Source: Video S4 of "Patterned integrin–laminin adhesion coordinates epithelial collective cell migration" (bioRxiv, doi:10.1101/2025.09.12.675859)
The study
The authors use zebrafish embryos to ask how integrin receptors and laminin, a basement membrane component, act in the posterior lateral line. In this system a primordium, a cohesive group of cells, migrates along the trunk and deposits neuromasts (sensory organ clusters). The neuromasts stay connected by a chain of interneuromast cells, which lies along the lateral line nerve. The authors compare mutants lacking particular integrins and laminin alpha5 with their siblings.

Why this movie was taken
It is part of the description of deposited lateral line cells in lama5 mutants; another movie shows the same kind of cells in a control embryo. The embryo is lama5 -/- and carries cldnb:GFP, a membrane-targeted GFP reporter that labels lateral line cells and also skin, shown in grey. Single panel, live imaging, started at 30 hours post-fertilization. The printed clock runs from 00:00 h to 02:08 h. Scale bar 20 µm. The red arrow was added by the authors to mark a position of interest.

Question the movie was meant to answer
How do the interneuromast cells and the chain they belong to behave over time without laminin alpha5?

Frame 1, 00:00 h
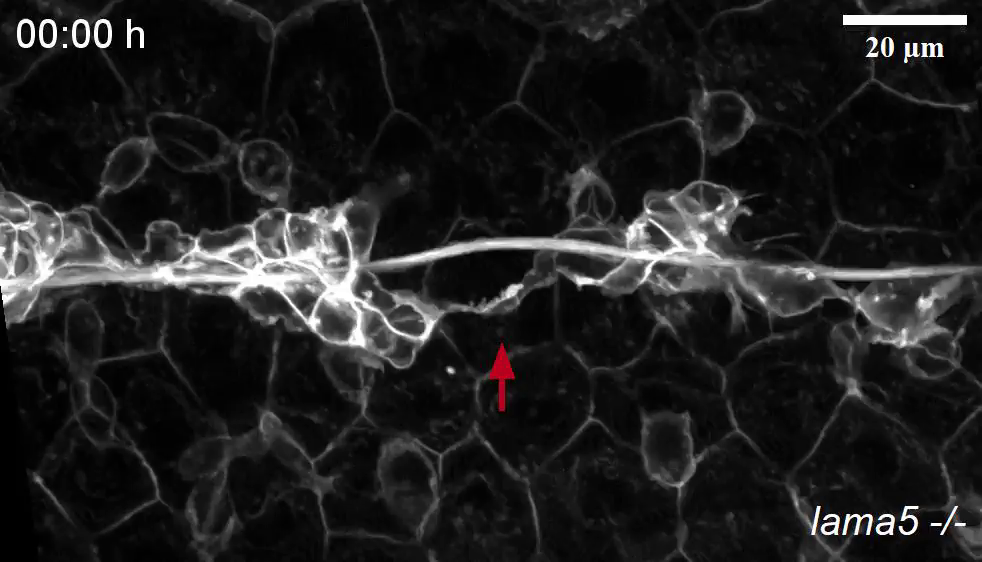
Interneuromast cells, left behind by the migrating primordium, normally form a continuous, elongated chain along the lateral line nerve, linking one neuromast to the next. To stay spread there, the cells probably need adhesion both to each other and to the basement membrane under the skin. Laminin alpha5 is one component of that matrix, and integrins are the receptors through which cells grip laminin. In zebrafish fins, loss of laminin alpha5 or of integrin alpha3 gives the same defect, and the two act in one pathway (PMC2855323). This lama5 mutant therefore tests whether the chain can stay spread and connected when that foothold is compromised.

The chain is already uneven. Cldnb:GFP membranes show rounded cells piled into clusters on both sides of the nerve, with bright shared borders suggesting that they still adhere to one another. Between two clusters, at the arrow, the chain narrows to a thin strand roughly 15 µm long with a bright, ruffled thickening. The strand widens into hollow, flattened profiles that straddle the nerve beside the right cluster, so it is probably a drawn-out part of a cell there; one frame cannot show pulling. The nerve, the smooth continuous cable, bows away from the strand, so here the chain is not lying along it. Around them, skin cells form a largely continuous polygonal sheet, so the overlying epithelium has not obviously broken down here.

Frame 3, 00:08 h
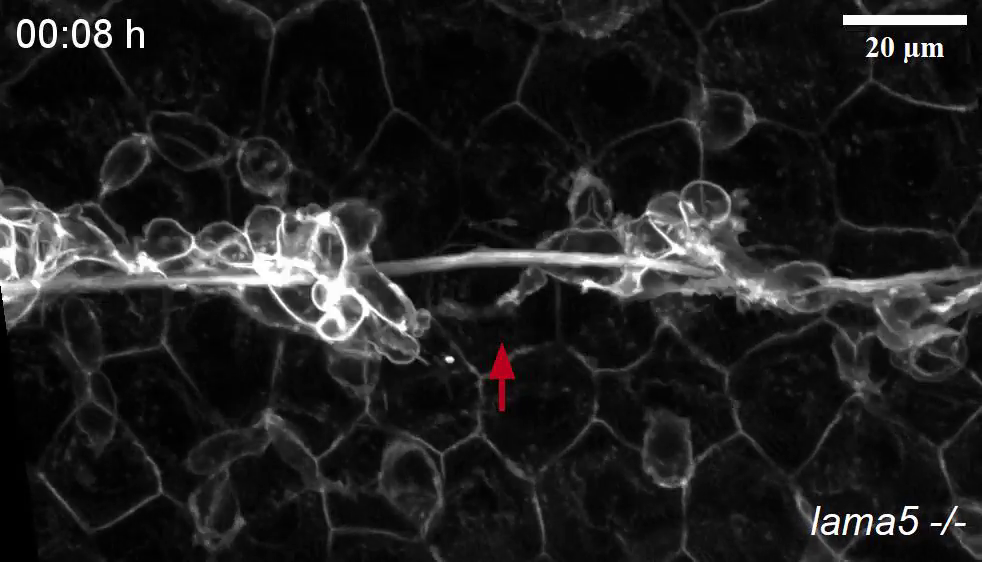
The chain's weakest link thins but holds. By 00:04 the interneuromast strand has become thinner and smoother between the two clusters. By 00:08 its middle and left parts fade to a faint, patchy trace, about half as bright as four minutes earlier but still above the dark background along its length, while a short, bright-tipped piece stays attached on the other side. Membrane is probably being drawn out of the strand or gathered at its ends. The cluster ends move only slightly, so nothing here looks like a snap under high tension.

Cells bordering the gap are not spreading to reinforce it. The left cluster's edge now ends in blunt lobes and a small rounded bleb, and a cell in the opposite cluster has become nearly spherical. Weak grip on a laminin alpha5-deficient matrix could explain this, since cells that keep holding one another but not the substrate tend to ball up. The flattened cell at the strand's right base, by contrast, still has smooth outlines on both sides of the nerve.

The nerve stays intact and its bow flattens while the strand still spans the gap, so release of the strand is not needed to explain it. Skin junctions hardly move, arguing against general tissue stretching.

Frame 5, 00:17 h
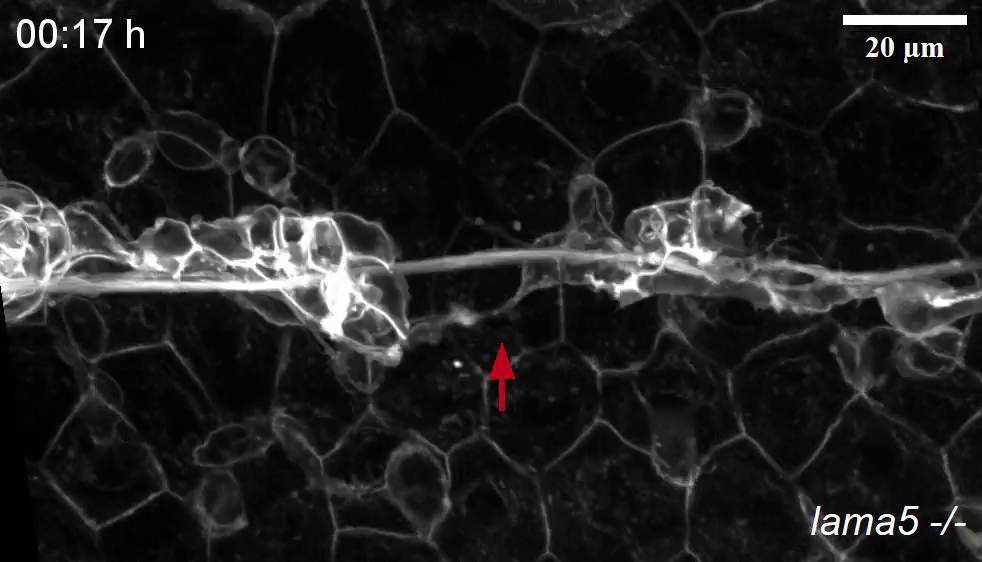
The two clusters remain linked, and the link now shows its origin. The flattened cell at the right cluster's edge straddles the nerve with smooth outlines, and by 00:13 its corner tapers directly into the thin, curved strand. By 00:17 this process runs through a small bright thickening to the tip of the left cluster, about 18 µm away. One thinly stretched cell therefore appears to carry the whole connection. Such a link suggests cells holding on by extended processes, not by bodies packed along the nerve.

Rounding also proves dynamic. The left cluster's terminal lobes and bleb withdraw by a few micrometres, and its small spherical profiles collapse into a bright, folded membrane mass. Across the gap, the spherical cell becomes angular and ruffled. This fits blebs expanding and being retracted by cortical actomyosin, probably in poorly anchored cells. They are actively remodelling without yet spreading to thicken the bridge. The nerve and skin remain intact.

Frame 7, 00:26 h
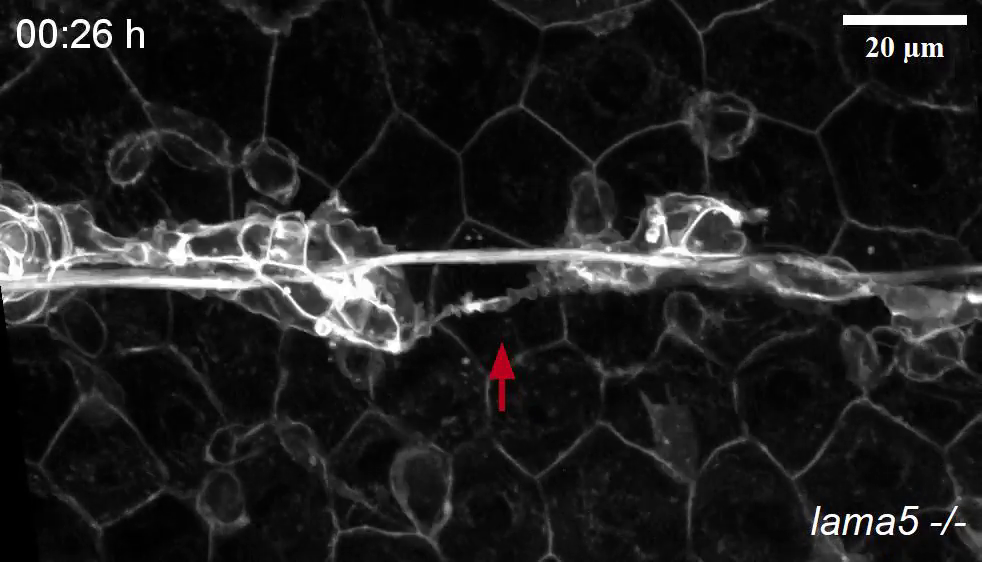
The two clusters stay joined, but the cell that joins them begins to change character. A continuous strand still runs from the left cluster's tip to the right cluster, and it brightens, with its thickening still near the middle. At its base, the flattened cell astride the nerve loses its smooth outline: by 00:22 its membrane looks granular with a ragged edge, and by 00:26 it is coarse and densely speckled. Over the same interval the smooth process becomes kinked and knobbly, although the gap hardly changes. Membrane is probably folding along a strand under little tension while the cell loosens its hold; early cell damage is another possibility, as no death marker is present. No cell body has entered the gap.

Other cells at the ends also keep changing shape. The left cluster's smooth upper lobe becomes jagged with small protrusions. Such restless edges without lasting advance would fit poor anchorage to laminin alpha5-deficient matrix, but cannot prove it. The nerve still crosses the gap unbroken, and the skin junctions keep their arrangement.

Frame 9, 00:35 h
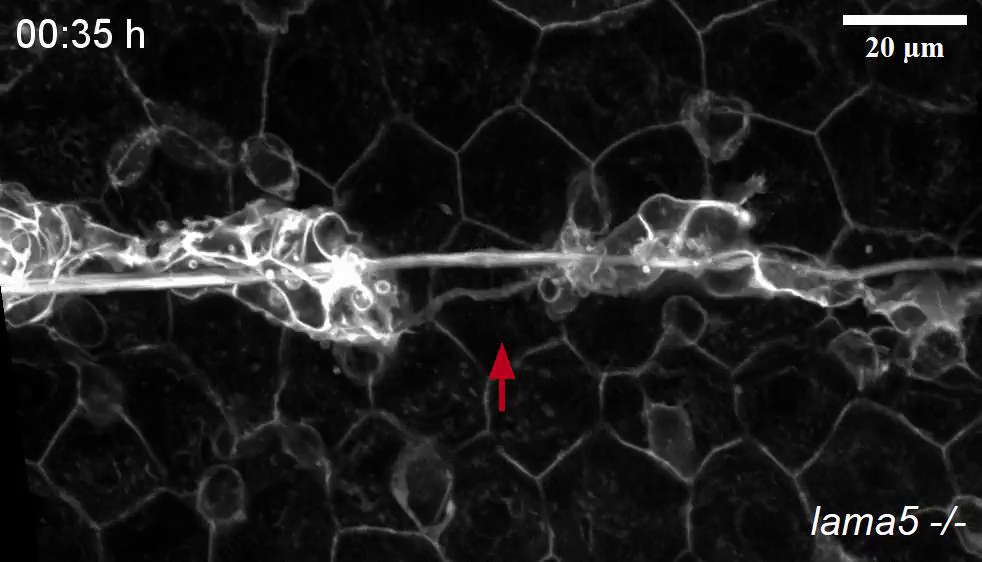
The cell that carries the link starts to bleb heavily, while its strand still spans the gap. By 00:31 the coarse, flattened cell at the strand's base has broken its outline into small lobes, and by 00:35 hollow rings roughly 2-4 µm wide bulge from it below the nerve, with a further knot of membrane above. Vigorous blebbing of a poorly anchored cell and the onset of cell death could both look like this.

The strand itself loses its bright thickening and kinks, leaving a smoother, dimmer and more even thread that persists at 00:35 with a gentle bend. Its folded membrane was probably smoothed out along the strand or drawn into one of the cells, so the thickening was a transient membrane store. The gap is only slightly wider, about 20 µm, so strong pulling by the clusters is not needed to explain the smoothing.

Small rings also appear in the left cluster's tip, probably blebs or internalised vesicles. In the right cluster, an upper cell broadens towards the gap by 00:35, so healthy-looking neighbours can still spread locally, but no cell body crosses. Nerve and skin remain intact.

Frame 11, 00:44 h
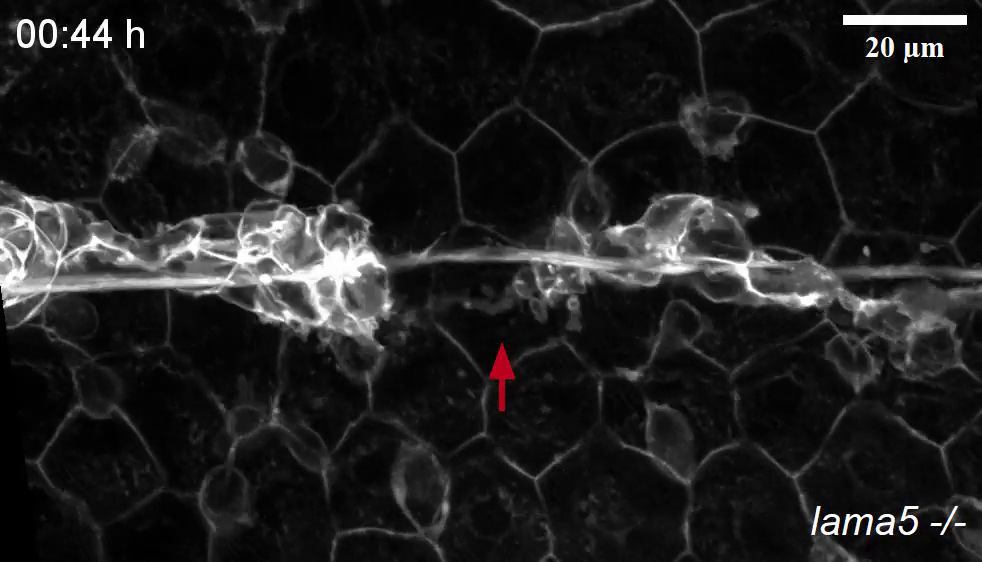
The link is failing as the cell that carries it comes apart. Between 00:39 and 00:44 that cell, at the strand's base, separates into several hollow lobes and rings 2-5 µm across, some on narrow stalks, below the nerve, while an angular, spiky remnant remains above it. The strand fades with it. By 00:39 its far end is reduced to faint smears beside the left cluster, and by 00:44 the remaining wavy length is dim and patchy, though a faint trace still crosses the gap. It lies slack instead of snapping back, so breakdown or withdrawal of the supporting cell fits better than rupture under high tension. Extensive blebbing into separate lobes raises the possibility of cell death, which this membrane reporter cannot confirm.

The left cluster also gives ground. Its tapered tip shortens by a few micrometres into a blunt, rounded end, and its small rings disappear, supporting retracting blebs there. Further along the right cluster, an upper cell becomes domed and loses its far protrusion, so its spreading did not last, but its borders stay sharp and joined. Nerve and skin remain continuous.

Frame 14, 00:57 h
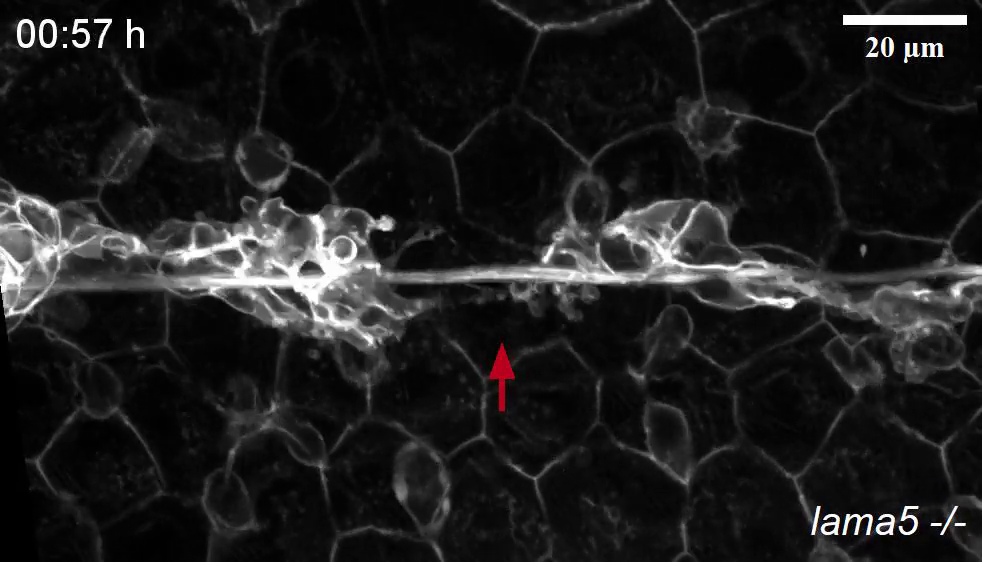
The bridging cell breaks into fragments, while the left cluster switches from rounding to spreading. A diffuse trace of the strand still reaches towards the left cluster at 00:48, but stretches of it are now barely above background, and by 00:57 only patches remain. Below the nerve, the lobes of the former bridging cell become a scatter of separate rings and bodies a few micrometres wide; a rounded, bright-edged part persists above the nerve. Progressive blebbing followed by scattering fits death of this cell, though shedding by a living cell remains possible.

Between 00:53 and 00:57, the left cluster's blunt end flattens and extends a tapered, ragged front about 7 µm into the gap beneath the nerve, with a faint branched process above it. The bright membrane mass behind it loosens, so folded membrane may be feeding this protrusion. Cells lacking laminin alpha5 can therefore still extend quickly; what they may lack is lasting grip. A ring about 4 µm wide in this cluster is probably a bleb or vesicle, showing that rounding continues alongside spreading.

The nerve straightens further yet stays unbroken, and the skin junctions hold.

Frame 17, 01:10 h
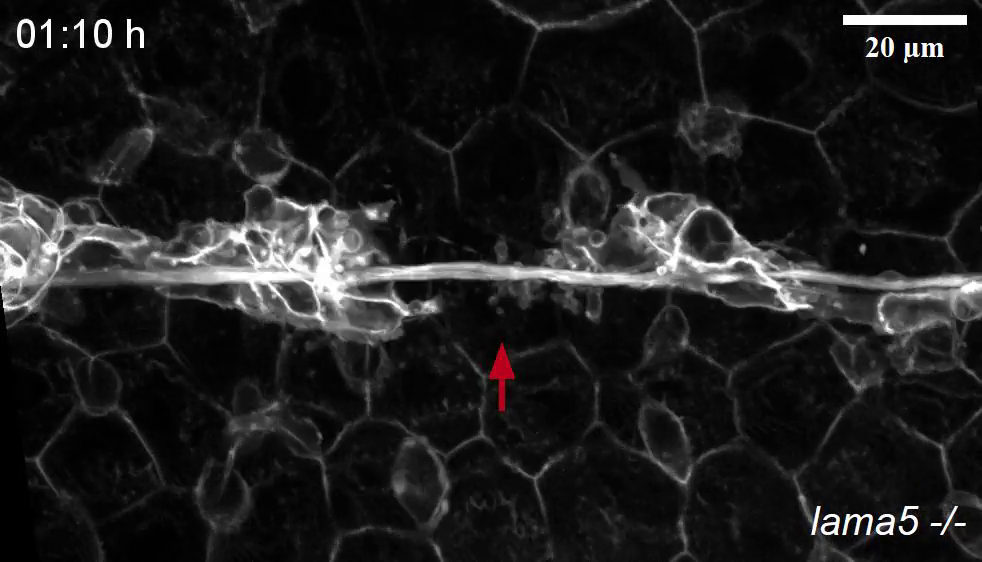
The left cluster's advance stalls, so its burst of spreading has not repaired the chain. Its front beneath the nerve stays broad and ragged at 01:02, then narrows, and by 01:10 a smooth-edged cell carries only a short, knobbly process reaching about as far as the 00:57 front did. The faint branched process above the nerve breaks into isolated traces. Extension without net progress fits protrusions that do not gain lasting grip, though a control is needed to tie this to laminin alpha5.

Inside that cluster, cell borders straighten and fan out from a bright focus by the nerve. Actomyosin may be drawing the cells together there, but overlapping folded membranes could look similar.

Across the gap, the last coherent part of the bridging cell, above the nerve, collapses at 01:06 and by 01:10 is a loose group of rings and flakes. Fragments now lie on both sides of the nerve. Because the cell has come apart throughout, death is the likeliest reading, though unproven without a death marker. The damage is local: the cells just beyond keep bright borders meeting at a sharp junction, and one rounds into a dome. The bridge has thus been lost along with the cell that formed it. The nerve and skin stay continuous.

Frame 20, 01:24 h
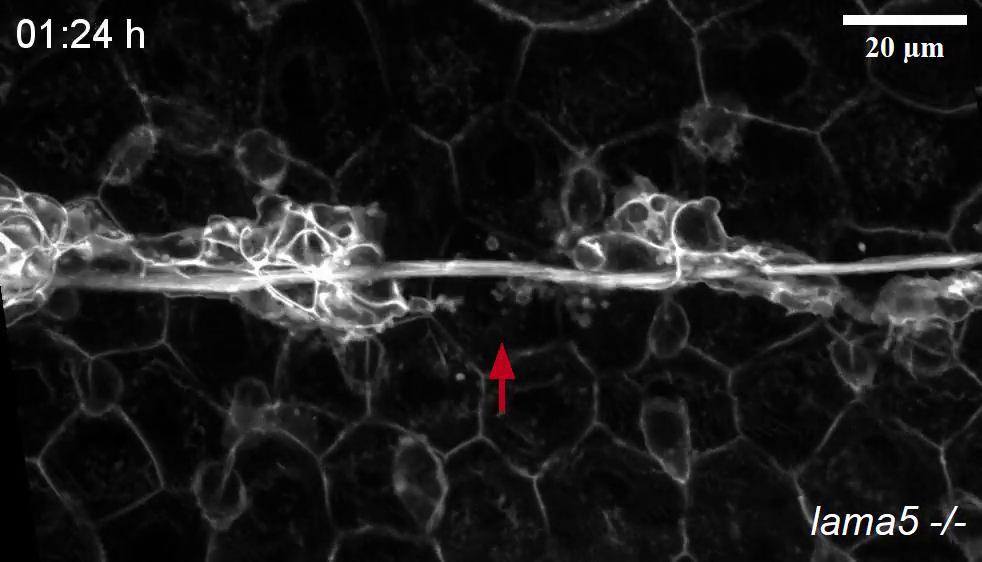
The right cluster closes up behind the lost bridging cell. Its surviving cells keep bright, shared borders, and the one now facing the gap has a smooth, curved outline along the nerve. At its gap side a bright, ring-shaped membrane body appears by 01:15, about 7 µm long, and by 01:24 it is a rounder profile some 4 µm wide. It could be a bleb, an infolding or engulfed debris; in zebrafish skin, epithelial cells do engulf apoptotic bodies from dying neighbours (PMC6400930). The cells are compacting rather than spreading, and the neighbouring domed cell pushes out a bleb about 3 µm wide.

A second weak link is emerging beyond that cluster. The broad, dim sheet joining it to the next cells narrows into a faint, sagging neck, and a dark space opens between it and the nerve. The nerve shifts away there, so losing contact with it may contribute alongside poor matrix grip.

The left cluster's borders become curved, packed outlines, and its knobbly process gains only a few micrometres. Membrane fragments remain in the first gap, with no visible bridge. Nerve and skin stay intact.

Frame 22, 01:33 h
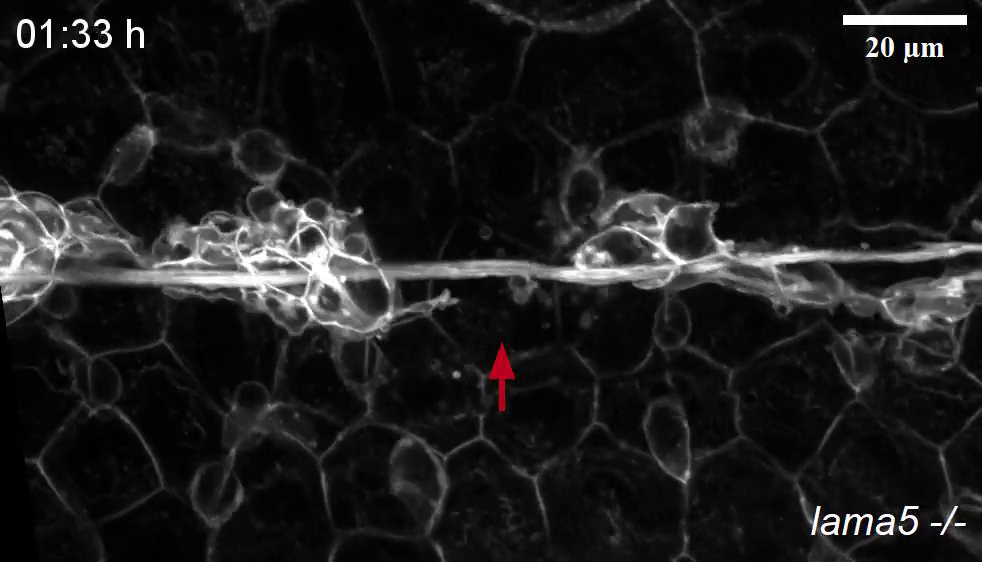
The chain is also thinning on the far side of the left cluster. The cell band joining it to the next group dims by 01:28, and by 01:33 a notch a few micrometres wide opens above the nerve beside a ragged cluster edge. The two groups still meet in a low, dim strip of membrane along the nerve, so this link is narrowed but not broken.

The left cluster's cells rearrange without re-entering the original gap. A cell facing that gap enlarges into a smooth oval spanning the nerve, and rounded lobes bulge from both flanks. The knobbly process straightens and thins, yet its tip stays put. Probably cortical tension and cell-cell adhesion dominate shape here while the tip finds only limited hold.

Across the gap, the domed cell loses its bleb and becomes concave with pointed corners, so rounding remains reversible. Beyond it, the second weak link persists as small, beaded lobes, even as the nerve shifts farther away. Fewer fragments remain in the gap, consistent with dispersal or clearance of the former bridging cell. Nerve and skin stay continuous.

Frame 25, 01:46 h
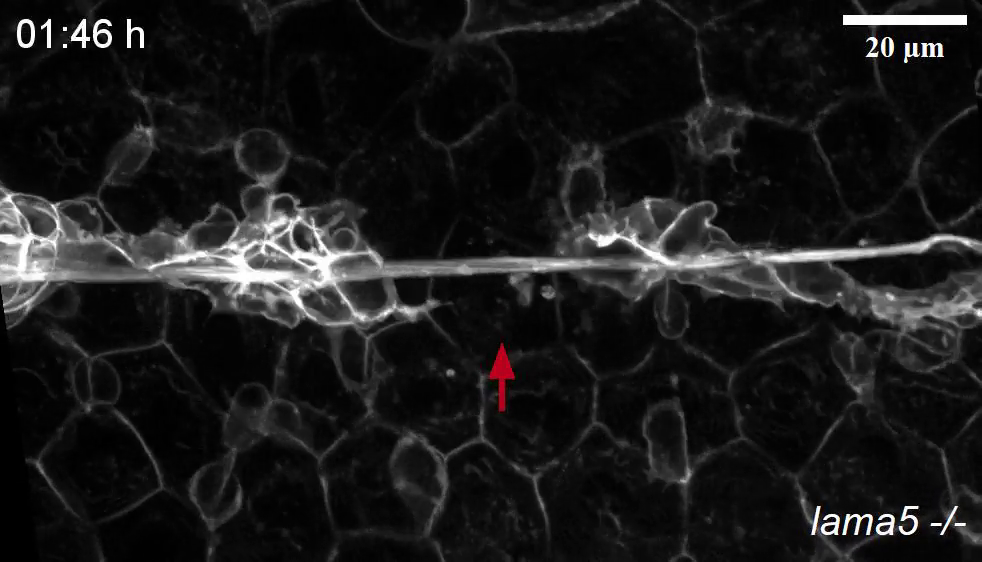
The chain thickens again beyond the left cluster, while the original gap stays open. The notch is still open at 01:37 and 01:41, but the left cluster extends towards the neighbouring group, and by 01:46 a dim sheet above a bright border along the nerve fills it. These cells can broaden a narrowed contact without laminin alpha5, perhaps using the nerve as a track.

This spreading comes with rearrangement inside the cluster. A second bright membrane focus forms beside the nerve, with borders radiating from it, consistent with local actomyosin contraction or folded, overlapping membranes. On the gap side, the large oval cell shrinks and the knobbly process shortens by a few micrometres, so spreading is favoured where neighbours are close.

Across the gap, the membrane body at the right cluster's edge tightens into a bright ring by 01:37, opens into a hook and collapses into folded membrane by 01:46. A retracting bleb or a collapsing internal compartment would both fit. A thin sheet spreads below the nerve there, but no cell enters the gap. The second weak link persists, although the nerve beyond it now kinks.

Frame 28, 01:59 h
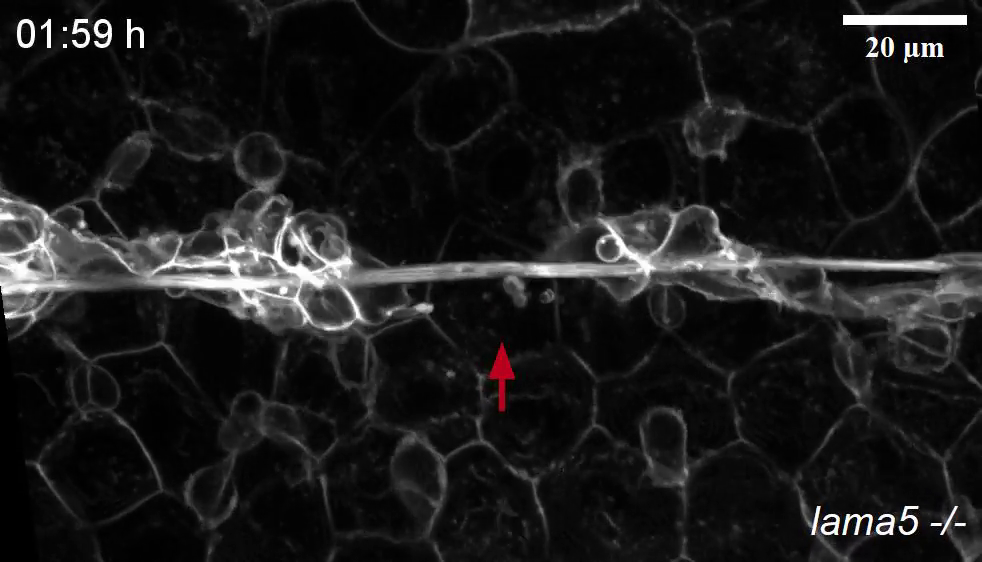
The chain recovers beyond the right cluster while the original gap stays open. At the second weak link, the bright, beaded lobes flatten into a dimmer, broader sheet by 01:55. This sheet then extends back towards the nerve and narrows the dark space between them. The nerve's kink straightens over the same interval, so nerve and cells come together from both sides. These cells are probably unfolding stored membrane as they spread, helped by neighbours and perhaps the nerve, so this link was strained rather than doomed.

Cells facing the gap do not advance. The left cluster packs into smooth, rounded outlines and its edge draws back a few micrometres, leaving a process whose bright tip stays put. That suggests local attachment without enough traction to pull the body forward. In the right cluster, folded membrane reopens by 01:50 as a ring 4-5 µm wide that persists to 01:59. By then a dim, domed cell outline lies around it on the gap side, so the ring is enclosed by a cell, at least in projection, which favours an internal vesicle or engulfed body over a bleb. The thin sheet below the nerve retracts. Skin junctions hold.

